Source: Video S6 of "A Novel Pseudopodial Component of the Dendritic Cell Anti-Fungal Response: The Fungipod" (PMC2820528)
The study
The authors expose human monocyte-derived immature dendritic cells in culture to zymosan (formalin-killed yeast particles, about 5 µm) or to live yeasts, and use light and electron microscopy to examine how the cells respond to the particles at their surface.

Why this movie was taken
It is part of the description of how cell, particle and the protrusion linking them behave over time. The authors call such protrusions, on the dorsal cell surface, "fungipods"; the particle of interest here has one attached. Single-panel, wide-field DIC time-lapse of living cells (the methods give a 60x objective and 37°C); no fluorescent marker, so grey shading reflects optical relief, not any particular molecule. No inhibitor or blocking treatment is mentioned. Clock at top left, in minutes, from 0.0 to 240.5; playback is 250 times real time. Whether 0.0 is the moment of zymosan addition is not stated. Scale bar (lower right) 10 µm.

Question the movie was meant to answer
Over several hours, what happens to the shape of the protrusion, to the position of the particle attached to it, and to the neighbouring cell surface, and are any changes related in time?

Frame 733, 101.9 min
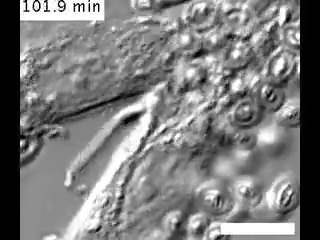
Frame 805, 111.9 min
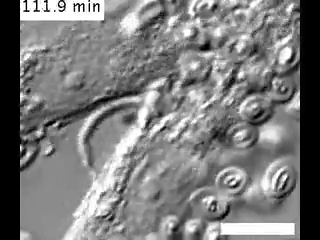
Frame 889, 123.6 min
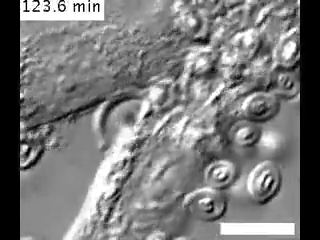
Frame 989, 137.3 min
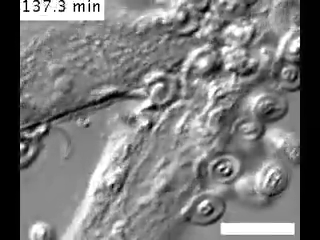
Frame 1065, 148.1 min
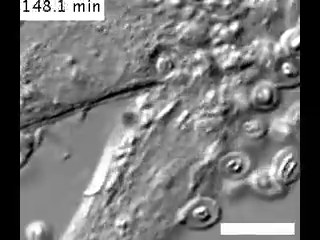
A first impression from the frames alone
The fungipod seems to be absorbed sideways into the cell margin instead of shrinking back evenly to its base. Seen: from about 110 min the inner shaft lies against the cell-body margin. The free arc then gets smaller and tighter, its tip stays near the process until about 129 min, and at 137 min the margin is a thick straight line ending at the rounded body. Inference: the membrane may zip along the shaft from the base outward, or the shaft may be laid down as a marginal cable. This differs from simple tip disassembly or pulling in at the base. Tilt, or the margin overgrowing the shaft, could look similar.

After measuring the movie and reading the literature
Fungipod swings over cell edge, not absorbed sideways
In the one event filmed, a rod-like protrusion comes to lie along the cell edge as its free part shortens, but its last visible part then seems to swing across that edge onto the cell, which argues against its being absorbed into the edge.

A dendritic cell holds a yeast particle by a rod-like protrusion, the fungipod. The first reader saw the rod meet the cell edge while its free arc shrank, and proposed that it was absorbed sideways into the edge. The decisive tests, 3D imaging and marks on the shaft, cannot be run on this film. What follows concerns one event in one cell.

The contact and the shrinkage are real. The rod was about 2.7 µm from the edge at frames 730-745 and close to it by 850. Its median reach fell from 7.9 to 2.7 µm.

The details mostly do not favour zipping. The rod approached broadside, and its free part shortened and lengthened again between frames 952 and 967. The point where it leaves the edge moved about 1 µm while reach fell by about 5 µm. That small drift is significant and in the zipping direction, and contact may have spread by 1.5-2 µm, so some adhesion is possible.

The end is the most telling. In all 4 kept frames from 979 to 988 a bright ridge lies on the cell side of the edge, scoring 51-84 grey levels near the rod. None of 110 frames outside the window reaches 51 there; at a second position near the rod 1 of 110 reaches the event level; two other stretches of the edge show nothing. A bright spot is then found 8.1 µm from the particle at 991 and 2.8 µm at 1012 (frames), although it was not tracked as one object. Edge darkness at one position returns to its earlier value; at another the test is unclear. The particle then rises about 4 µm, while a dust spot stays within 4 px.

The simplest reading is that a shortening rod swung across the edge and collapsed beside its particle, and that a flat image makes this look like absorption. I give it 70%. That the ridge is the rod, whether it lay above or below the cell, and what drove it are untested.

The paper calls fungipods dorsal, reports rotation and kinking, and says that this particle was finally phagocytosed, but does not describe how the shaft is lost. Figure S3 counts particle fates, not shaft fates. The reader's polarity is reversed relative to Figure 1B. Sweeping, shortening filopodia (PMC8960877) and lateral filopodia becoming arcs (PMC2910478) are the nearest relatives elsewhere.

None of three other movies shows a mature fungipod disappearing beside an edge, so repetition is untested. Interest is low.

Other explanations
1. Zipping or fusion of the shaft into the margin: about 12%. For: close contact for about 20 min, significant outward drift of about 1 µm, possible late spread of 1.5-2 µm. Against: small beside the loss of reach, reversible free arc, ridge on the cell side.
2. Lasting marginal cable: about 3%. Against: margin darkness at s=90 returns to the earlier value by 994-1030. A cable too thin for DIC is not excluded.
3. Margin overgrowing the shaft: about 7%. Against: the margin at x=65 moved from about y=118.6 to 113.2 between frames 820 and 988, away from the free space.
4. Shortening only, at either end, with an unrelated ruffle on the cell side: about 8%. For: shortening is real, and ruffles occur in these cells. Against: the ridge is rare outside the event. DIC cannot separate loss at the tapering end from reeling toward the particle.
5. Drift, focus or compression: not the main cause; dust spot moved no more than 4 px, no splice in the window. Compression and focus limit thin strands.

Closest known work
Nearest: PMC2820528 (source; passages and figures opened): dorsal fungipods growing with rotation and kinking, with eventual phagocytosis. Left as new: only this one episode of sweep and disappearance, undescribed there.
PMC8960877 (opened, passages): filopodia rotate, sweep, buckle and shorten through twist of the actin shaft. Same: sweeping with shortening. Differs: thin filopodia, other cells, no yeast particle, no margin contact.
PMC2910478 (opened, passages): lateral filopodia move toward the cell body, merge and become actin arcs with myosin II; nearest to the 'marginal cable'. Differs: migrating melanoma cells with fluorescent actin; no lasting cable is seen here.
No paper found on sideways absorption of a fungipod; the search covers titles and abstracts only.

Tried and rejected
The first crossing tracker jumped to debris at s=50-60 and was replaced by a constrained one, which still fails before about frame 805. Ridge-maximum positions in a check often hit the search limit, so they were replaced by the controlled score in a check. Margin thickness at s=102 does not separate the periods clearly. The brightest-spot series after 988 is not proof of one object. Total shaft length was not measured reliably and is not reported.

